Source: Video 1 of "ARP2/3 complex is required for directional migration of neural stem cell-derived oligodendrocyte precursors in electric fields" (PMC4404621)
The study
The authors grow mouse neural stem cells into oligospheres (floating clusters of oligodendrocyte precursors), let them attach to a coated glass chamber, apply steady direct-current electric fields, and film the cells that leave the spheres. They compare normal cells with cells lacking ARPC2, a subunit of the actin-nucleating ARP2/3 complex.

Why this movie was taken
It is a control for the field response of normal (ARPC2+/+) cells. An oligosphere with cells around it is filmed in a single panel of unlabelled, greyscale transmitted-light images. A field of 200 mV/mm is applied for 2 h; the polarity is then switched at the same strength and filming continues for 2 h. Images were taken every 5 min. About 49 distinct frames fit the whole 4 h, with the switch near the middle. No clock, scale bar or pole labels are visible in the supplied frames; which side is the cathode at first is not stated.

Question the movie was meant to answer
How do the cells move in the field, and does anything about their movement change after its polarity is switched?

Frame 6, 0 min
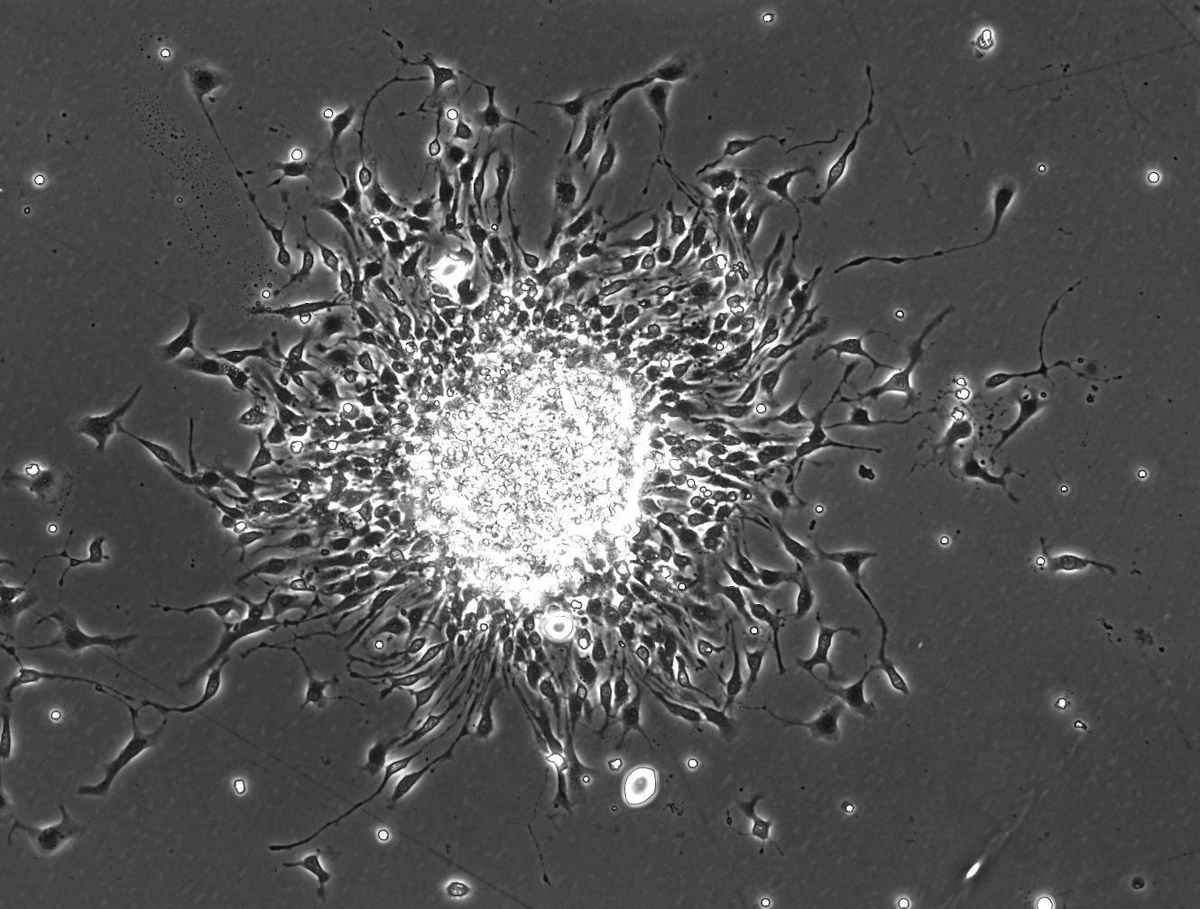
An oligosphere of oligodendrocyte precursors has settled on the coated glass and is dispersing, as its cells exchange attachment to one another for attachment to the substrate. The core is still a multilayered mass, too thick for phase contrast to resolve its cells. Around it, crowded small somata give way to spindle-shaped cells aligned like spokes, and beyond them single bipolar or branched cells extend long, thin processes across open glass.

Precursors like these usually crawl by extending a leading process, whose tip is driven by actin polymerisation, including ARP2/3-nucleated branched networks, and then pulling the soma forward. Crowding and contact repulsion probably orient them outward, toward free space. In other migrating cells, a steady field is thought to bias this machinery by redistributing charged membrane proteins and polarising signals such as PI3K. Opening cards give the first polarity, so one flank of the halo is known to face the cathode. Adult neural precursors and neurosphere-derived neural cells migrate toward the cathode (PMC4413998, PMC5666257), so that flank is the one to expect these ARPC2+/+ cells to favour, and the opposite flank is where the field has to overcome the outward bias.

At this starting point the cells spread on all sides and their processes point in many directions, so the halo shows no clear common axis; its unevenness looks like ordinary variation in outgrowth. Small refractile round bodies are probably loose, dying or, in some cases, dividing cells. One frame cannot show movement, so this is the baseline for judging direction.

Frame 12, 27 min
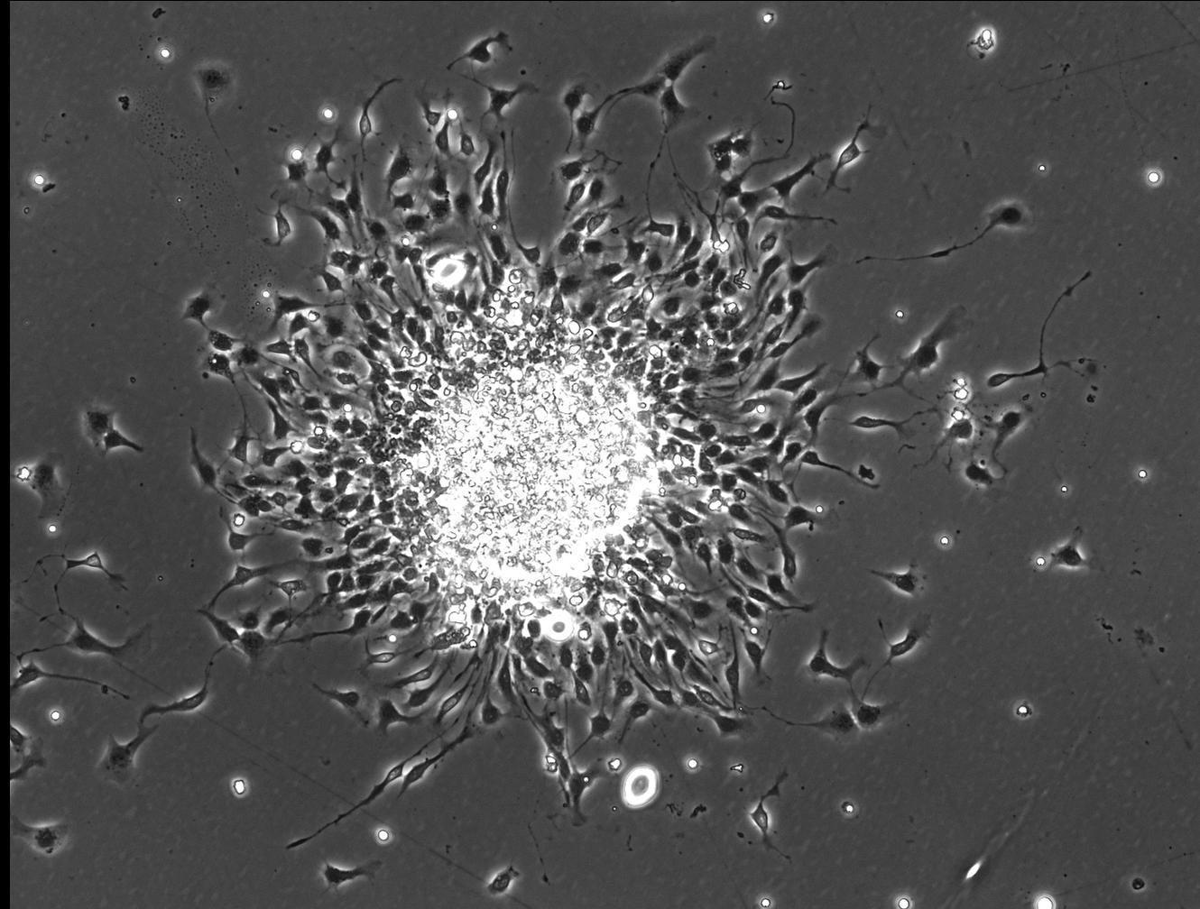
The cells are mainly remodelling: many withdraw long processes and pull in their somata, the rear-release step that precedes a change of direction. At the outer edge, a long process joining one precursor to the halo thins, beads and parts by about 14 min, leaving a stub. Several halo cells become shorter and the spoke pattern loosens. Some long processes persist, so this is not a general collapse. Actomyosin contraction and loss of adhesion probably drive it; the field may trigger it, though mechanical or medium disturbance at the start could too.

A weak common direction is already present. Averaged over the halo, the cells shift toward the cathode-facing flank in every interval so far, and so do several peripheral cells: away from the sphere on that flank, but inward on the opposite one, which outward dispersal alone does not predict. Other cells stay put or move otherwise, so the bias is small beside each cell's own remodelling. One rounded cell beyond the halo has spread and crawled the same way, so it was alive, not dying. At the core's margin, more rounded cells become distinguishable, suggesting loosening, although focus may contribute.

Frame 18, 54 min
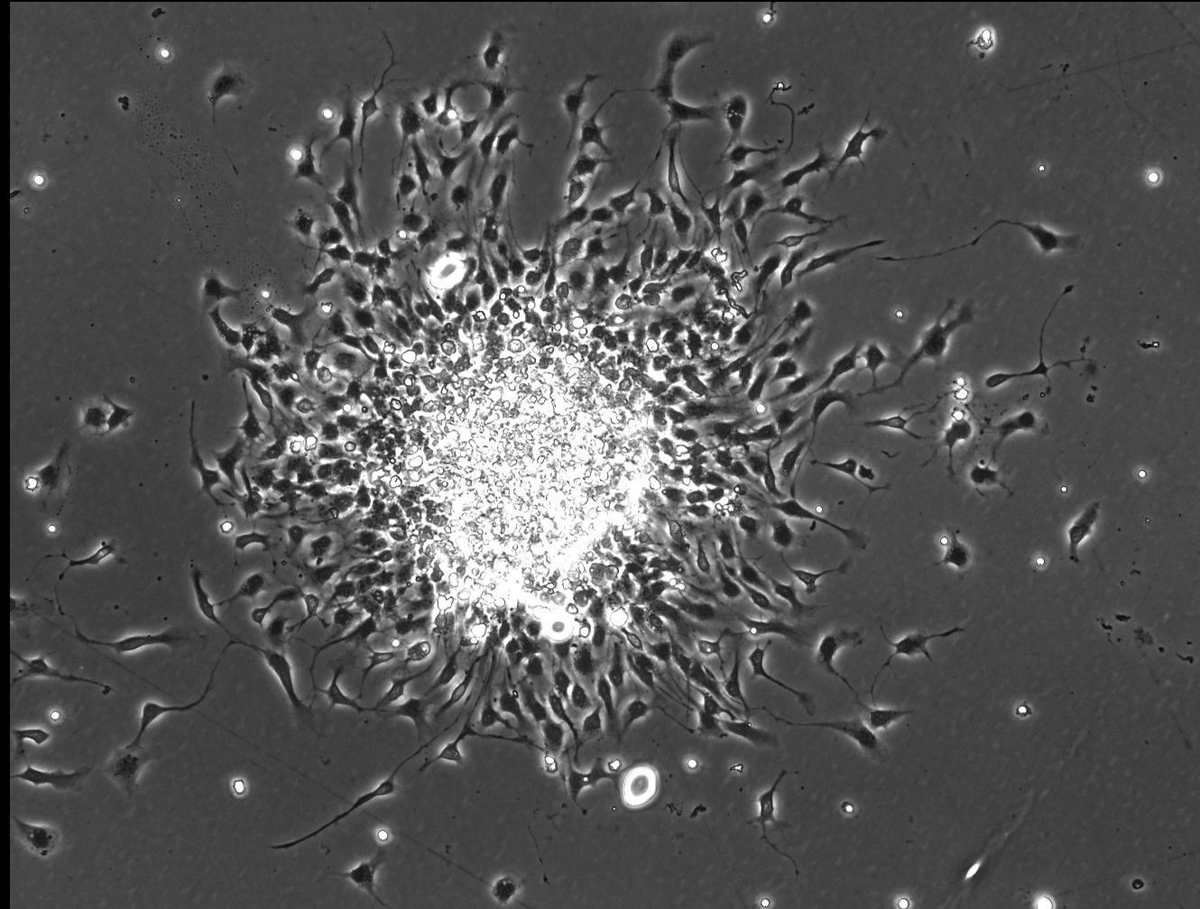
The precursors now turn their loosened contacts into directed crawling, and individual cells show the shared cathodal bias more plainly. On the cathode-facing flank, several single cells move farther from the sphere, one by about two soma widths. Another carries its soma outward and leaves a long, thin process pointing back toward the halo, so its front and rear are now distinct. On the opposite flank, some isolated cells elongate and crawl the same way, toward the sphere, which crowding or contact repulsion would not predict.

The field has probably biased protrusion to the side nearest the cathode, letting actin assembly build a front there while contractility retracts the rear. The images cannot show these molecules.

The alignment remains partial. One precursor keeps its soma in place, and another keeps a long process that extends slightly farther the other way. Halo cells still radiate outward, with spindles reaching farther on the cathode-facing side, so neighbour contact probably competes with the field.

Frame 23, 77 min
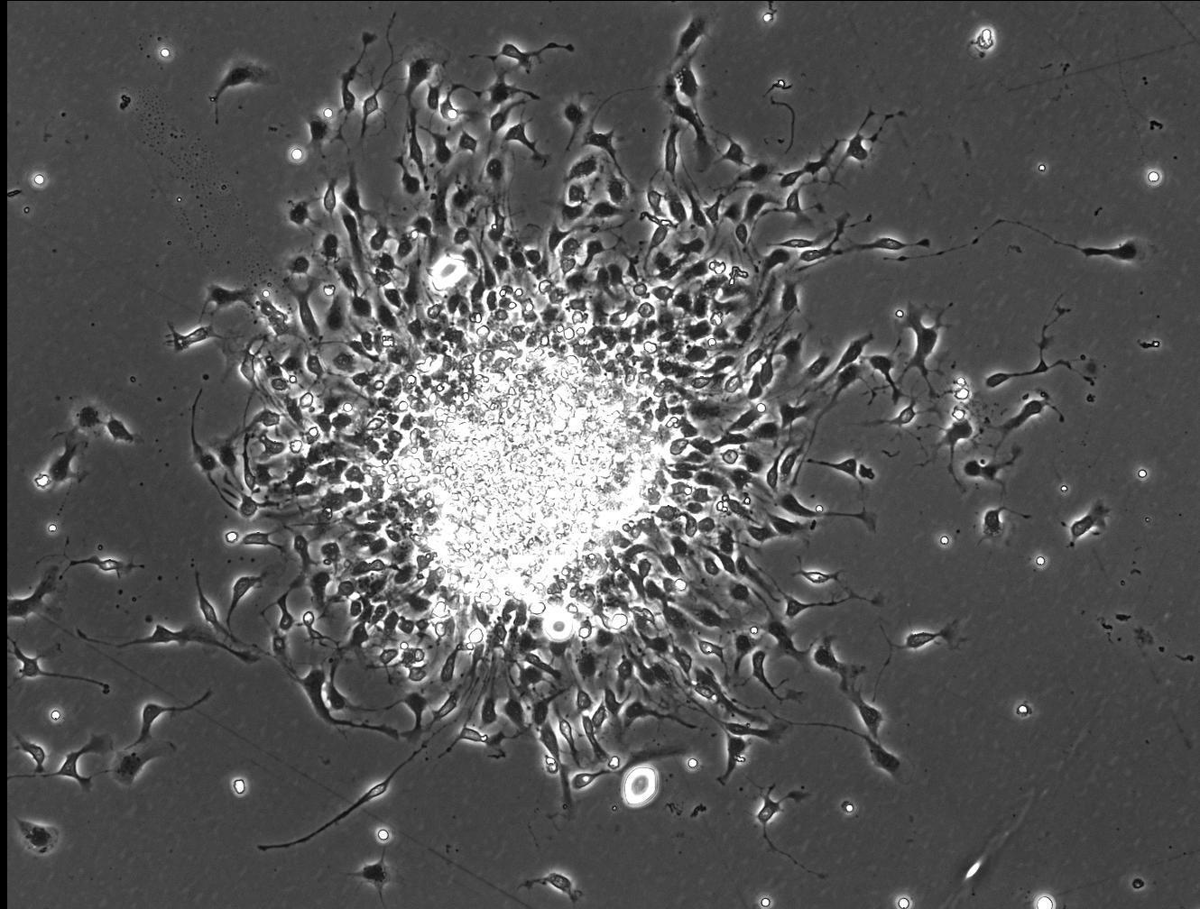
The precursors sustain directed crawling, and more of them now show a front and rear along the common axis. The leading cell on the cathode-facing flank advances by about two soma lengths, its fastest stretch so far; its tail still points toward the halo, stretched thin and beaded, so the soma probably moves faster than rear adhesions release. A halo spindle moves out close to that tail, perhaps guided by contact.

On the opposite flank, a cell extends a long front along the halo's edge, tangential rather than outward. Beyond the halo, a compact cell spreads and crawls the same way, which strengthens the case for a field bias because it has no crowd pushing it. Selective stabilisation of protrusions facing the cathode probably underlies this.

The bias still does not capture everyone: one long process persists and lengthens slightly the other way, a cell on the opposite margin emerges outward, and cells on the flanks across the axis still stream radially. Dispersal and field guidance therefore operate together.

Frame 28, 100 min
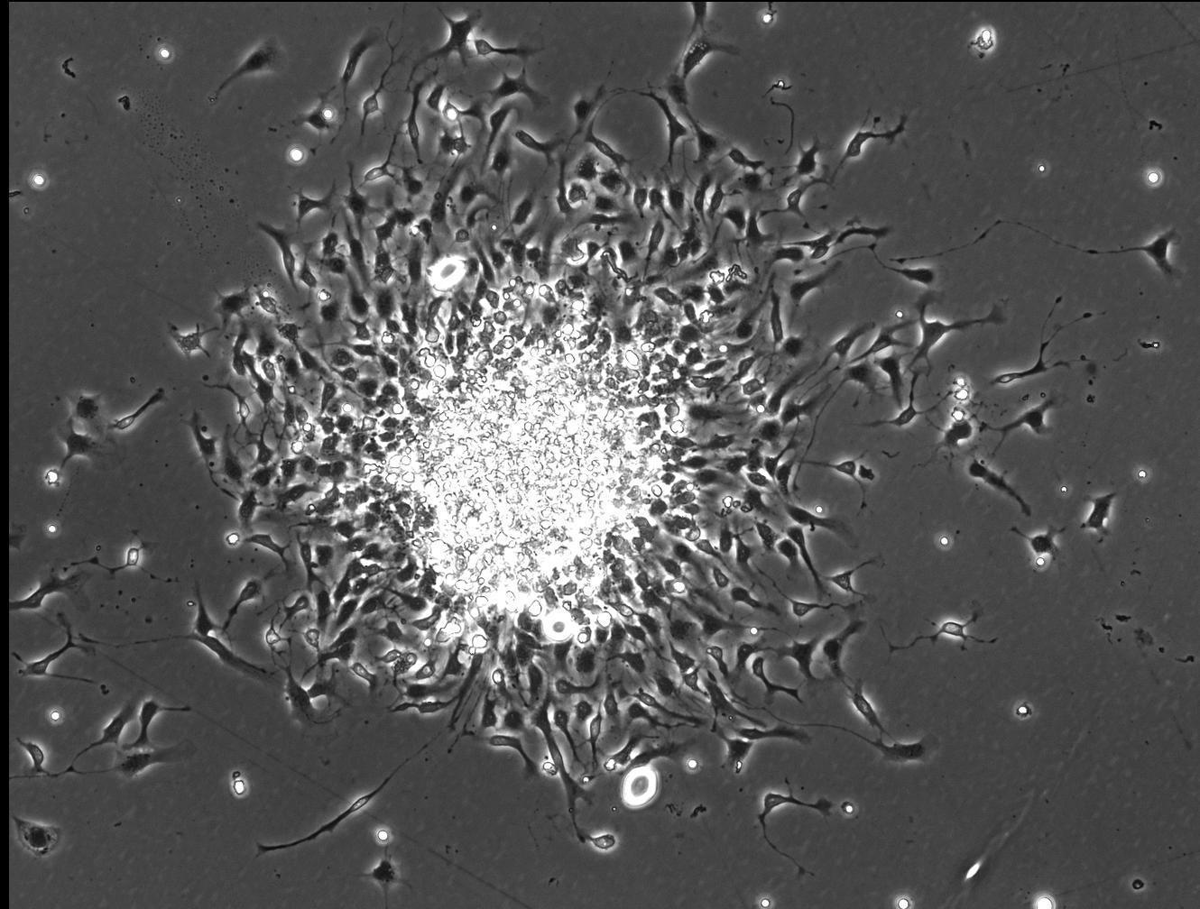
The field bias now reaches cells that had been moving radially. On a flank across the axis, a precursor whose front had pointed outward swings it toward the cathode side, suggesting that existing polarity can be re-aimed. On the opposite flank, a long cell crawls inward to the halo, trailing a thin process behind it, and another builds a front toward the sphere. This weakens crowding as the sole explanation.

The leading cell slows: it gains less than a soma length, mostly by about 86 min, first elongating and then splitting its front into two diverging branches. Competing actin-driven protrusions probably let it sample several headings, at the cost of speed, while its beaded tail remains attached. Nearby cells also elongate or advance, mostly on slanted paths.

The override is still incomplete: one bipolar cell's soma slides slightly along its long process against the bias, perhaps guided by established adhesions. More cells become resolvable at the core's cathode-side margin, consistent with continuing dispersal.

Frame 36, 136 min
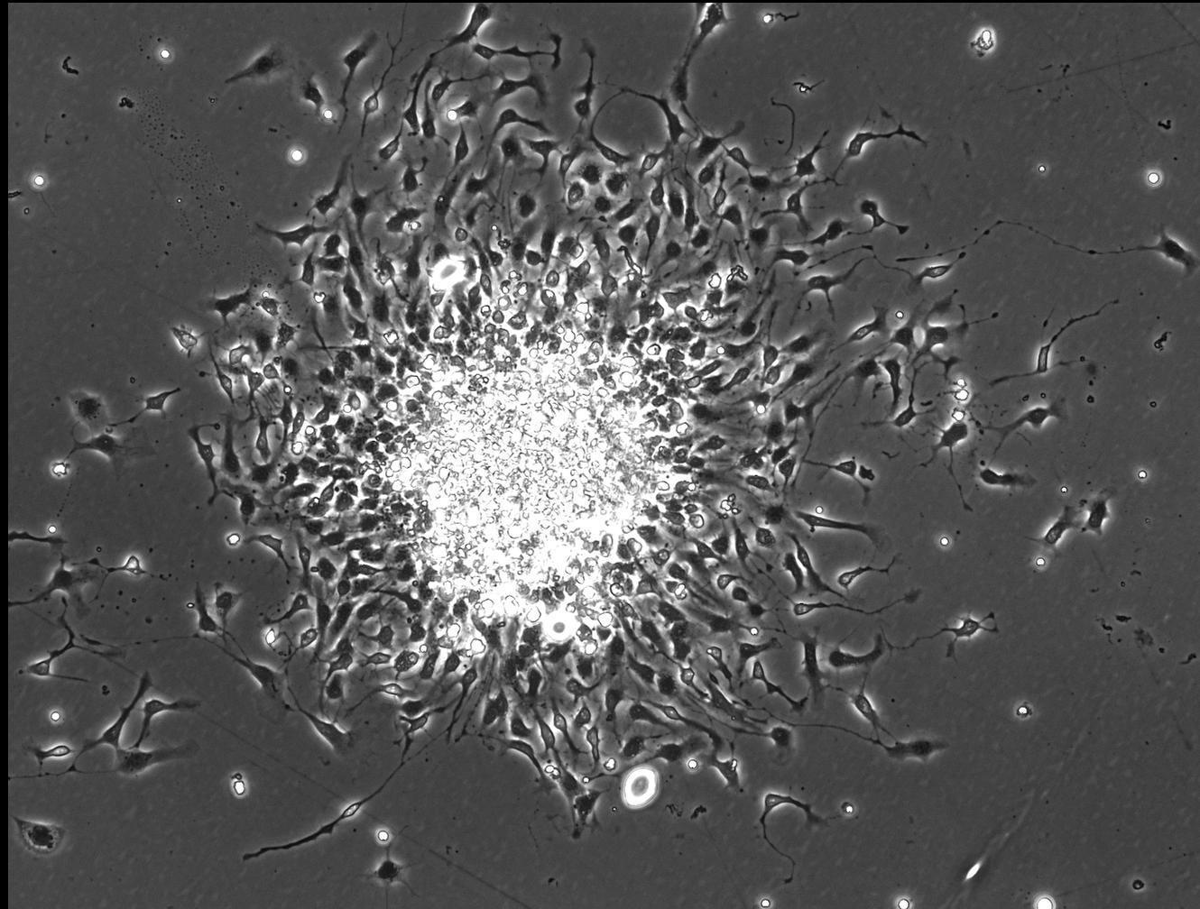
The precursors meet the polarity switch in this interval, and only the last image, about 5 min after it, belongs to the new field. The images on either side of the switch differ no more than neighbours do, so no filming was lost and the interval covers only about 15 min of crawling. Up to the switch the halo keeps its old bias. Across the switch its average motion toward the old cathode falls to less than half, and cells on the flank now facing the cathode already shift outward on average, so the response starts within minutes although no single cell has clearly turned.

Several isolated cells on that flank still end slightly closer to the sphere, and another bends along the halo margin on its old heading. The leading cell resolves its split front into one before the switch, probably as one actin-driven protrusion outcompetes the other, and advances at about its recent pace. Established polarity and adhesions probably outlast the field change in such cells. On the first cathode flank, one long cell shortens before the switch, so its contraction is ordinary crawling; a few somata there also become rounder and more refractile.

Radial outgrowth also persists: spindles lengthen outward across the axis, and the bipolar cell beyond the halo keeps sliding against the original bias.

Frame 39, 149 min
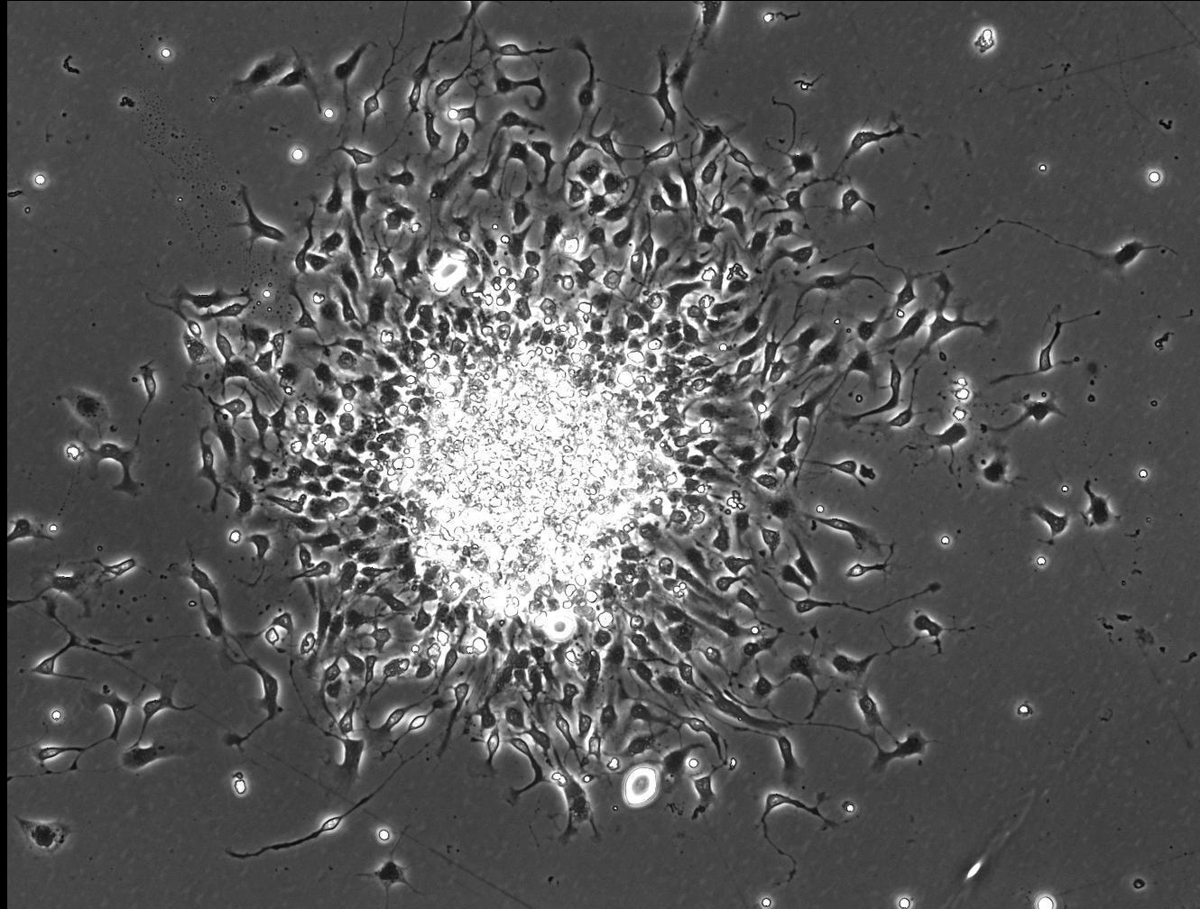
The precursors are reversing, and the change runs through the whole halo rather than starting on one flank. Averaged over the halo, motion now points to the new cathode in every interval. The flank facing the new cathode gains outward movement first, while the other mostly stops advancing. On the flank facing the new cathode, a halo-edge spindle bends its front away from the sphere by 145 min; outward movement there fits reversal but also dispersal, so the cells turning inward on the other side carry more weight.

The clearest of these is the leading cell. Its front begins to pull back by 140 min, then its soma drops back roughly one soma length by 149 min, so it turns about 10 to 15 min after the switch. It travels toward its beaded old tail and leaves a short process where its front had been. Its old rear has probably become the new front, perhaps helped by adhesions surviving in that process. In giant Dictyostelium cells, actin waves on flat surfaces favour the new cathode about 13 min after a field reversal (PMC8942472), a similar delay. A branched cell lower on this flank also retreats by about a soma length, trailing a thin outward process.

Several neighbours only shorten or round up, perhaps because old fronts retract before new ones stabilise. Other cells barely move, so turning is not synchronous.

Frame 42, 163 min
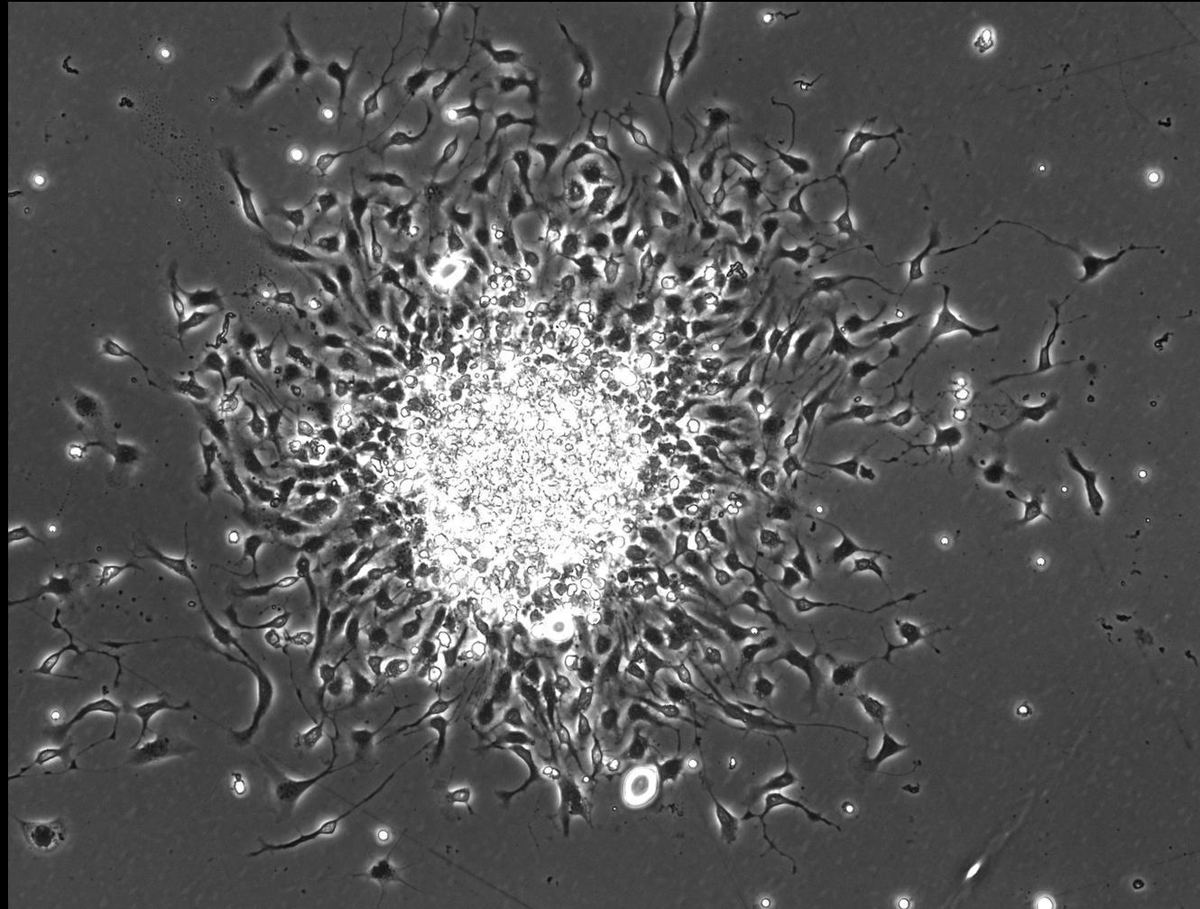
The reversal now reaches the flank that faced the first cathode as a whole: its average motion, still outward or stalled until about 154 min, turns inward, while the opposite flank keeps moving outward and gives clear cases of crawling along the new heading. One precursor there swings its front outward and moves about a soma length from the sphere, mostly after 154 min, trailing a thin process to the halo. Lower down, a halo cell leaves its neighbours and slants the same way.

On the first cathode flank, the leading cell keeps retreating, by about another soma length, while its former outward process persists. A nearby cell stretches inward, then shortens with its soma closer to the sphere; this suggests repeated protrusion, adhesion and rear release. Another precursor changes from rounded to spindle-shaped, so shortening can precede repolarisation. Inward movement on one side and outward on the other is hard to explain by dispersal alone.

Re-aiming remains uneven: a branched cell barely moves, another halo cell advances toward the leading cell's beaded process, and one isolated opposite-flank cell rounds in place. Differences in adhesion and neighbour contact probably set these delays.

